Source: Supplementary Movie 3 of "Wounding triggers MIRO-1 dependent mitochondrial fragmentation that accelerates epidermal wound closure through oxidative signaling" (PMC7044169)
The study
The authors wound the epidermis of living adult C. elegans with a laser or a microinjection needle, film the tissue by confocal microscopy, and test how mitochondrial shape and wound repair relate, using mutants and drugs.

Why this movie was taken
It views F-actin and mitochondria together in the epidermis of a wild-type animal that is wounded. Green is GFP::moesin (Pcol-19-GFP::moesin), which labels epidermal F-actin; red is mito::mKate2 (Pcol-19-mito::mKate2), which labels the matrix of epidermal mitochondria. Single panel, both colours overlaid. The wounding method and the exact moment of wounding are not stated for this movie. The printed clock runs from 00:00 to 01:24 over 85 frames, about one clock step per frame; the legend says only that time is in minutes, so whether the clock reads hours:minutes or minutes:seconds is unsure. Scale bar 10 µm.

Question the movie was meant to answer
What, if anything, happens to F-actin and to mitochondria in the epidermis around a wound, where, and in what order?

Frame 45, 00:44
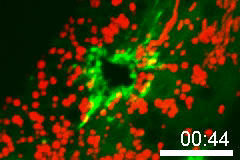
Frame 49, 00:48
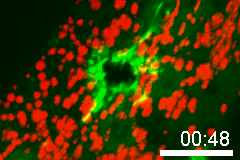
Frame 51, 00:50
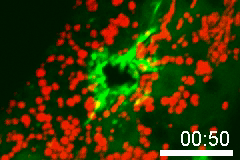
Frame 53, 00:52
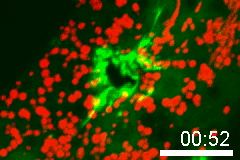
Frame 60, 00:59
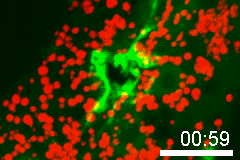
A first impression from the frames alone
A second, late wave of mitochondrial fragmentation in the survivors of the first. Seen: after the early fragmentation (already present at 00:05) one long rod and a bundle of thin parallel tubules stay elongated. The rod is still fairly continuous around 00:40-00:44. From about 01:02-01:04 it appears as short pieces, and by 01:12-01:24 as a row of beads. The thin-tubule bundle changes from streaks (00:05-00:33) to a granular clump (about 00:44 onward). The notes and summary treat mitochondrial shape as nearly fixed after 00:05, so this is underreported. Inference: these mitochondria may sit in a region that met a weaker or delayed signal, or respond to slow stress (ROS, ATP loss, strain) rather than to the first presumed Ca2+ rise. Slow focus drift, phototoxicity or tissue tilt could also make a tubule look beaded.

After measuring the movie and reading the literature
Surviving long mitochondria reshape without visible late breaking
In one wounded worm, a long mitochondrion that survived the first break-up grew thin and bent but stayed in one piece in all 80 post-wound frames, while a bundle of thin ones lost its alignment for reasons the movie cannot settle.

After an epidermal wound in C. elegans most mitochondria round up, but a few stay long. The first reader proposed that these survivors break in a second, late wave: a rod turning into beads and a bundle of thin tubules turning into grains. What the claim needs most, z-stacks and a long unwounded movie under the same light, does not exist here. All that follows is one rod and one bundle in one animal.

The rod fails the claim. It is one connected object at red 128 or above in 80 of 80 post-wound frames. A real row of separate beads beside it has gaps of 11-25 early and 80-88 late. The rod does change: it kinks from about frame 46 and its lower end parts from the cluster near the wound. Its connecting level drops, which speaks for some constriction: from 230 to 168 by frames 46-53, then flat at 165-180 to the end in one measure, and on down to 185 in another. Nearby bead brightness hardly falls, so dimming is not the reason. Red clips near 240, so slight constrictions may be hidden.

The bundle is less clear. Its streaks do lose alignment, 0.63 to 0.26 in coordinates that follow it, with little loss of nearby sharpness. Its resolved pieces stay at 5-6, whereas cutting it artificially gives 13-20. So it did not come apart into separated pieces, but beads that touch could be missed. I first thought closure crowds these mitochondria. The measured distance between rod and bundle does not shrink (51.4 to 52.8 px) while the hole falls from 825 to 60 px, so crowding by closure is not shown. Reorientation, overlap or depth change is likeliest; fission inside the clump is not excluded.

Other movies cannot decide. Movies 1, 2, 5 and 8 end within about 4 min; Movie 4 is long enough but shows only actin. Movie 2 shows thin tubules that outlast the first fragmentation while neighbours keep rounding.

The paper, the nearest known work opened, describes one fast, lasting and reversible response. Its needle-wound fragmentation falls from 5 min to 1 h, against a general second rise. The still pair from this experiment, Supplementary Fig. 2a, has one wounded time; Fig. 2 and Supplementary Fig. 1 add no late wounded mitochondria.

Verdict: late reshaping is seen, its cause is untested, and a second fragmentation wave is not supported. Users should also know that frames 1-5 repeat one pre-wound still.

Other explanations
1. Late true fission. Rod: about 5%; against it, 0 of 80 frames show a gap. Bundle: about 20%; touching, unresolved fragments would keep the piece count low, so it is not excluded. The paper's needle-wound fragmentation falls from 5 min to 1 h (Fig. 1e), against a general second rise, though regions differ.
2. Pearling or swelling without fission, from ROS, strain or light: rod about 15%, bundle about 15%. For: knobbly late outline and lower connecting level. Against: the rod thins. Phototoxicity is untested: unwounded panels without beading last seconds (Movie 1) to 4 min (Movie 8).
3. Focus or tilt alone: bundle about 10%. For: movement and red dips in frames 32-40. Against: nearby sharpness falls only about 7%, and anisotropy falls in blurred frames too.
4. Slow tail of the first wave (included in rivals 1-2): Movie 2 tubules still round up from 00:16 to 02:08 and the paper gives 5-10 min. The legend's minutes, and Movie 4's one frame per minute, suggest this clock is hours:minutes, which makes it unlikely.

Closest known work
Nearest: PMC7044169 (the source; opened). Same tissue; fragmentation within seconds, spreading over 5-10 min, lasting hours, recovered by 24 h. It does not describe late shape change of surviving tubules.
PMC9712903 (review, opened at passages): the site fragments first, surrounding mitochondria within minutes, distal ones stay connected; no late phase in the passages read.
PMC7225088 (Drosophila, opened at passages): no major morphology change on wounding, only reduced branching; no late wave in the passages read.
PMC7855202 and PMC7043892: seen as search results only.
Left as new: only an undescribed late thinning and bending of one rod and loss of alignment of one bundle, cause unknown.

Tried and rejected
Whole-field elongated fraction: noisy, touching objects merge (0.16-0.58). Fixed-window bundle anisotropy: mixed with drift (0.13-0.35). Automatic bead-pair gaps: caught pairs inside clumps. Peak counts: failed their control (artificial cuts 12-18 against 12-14; whole field 129 before and 135 after wounding). My first idea, that closure crowds the survivors, was dropped as a conclusion because rod-bundle distance does not shrink. Rod width proxy (12.7 to 7.1 px) includes neighbours, so it is only supportive.

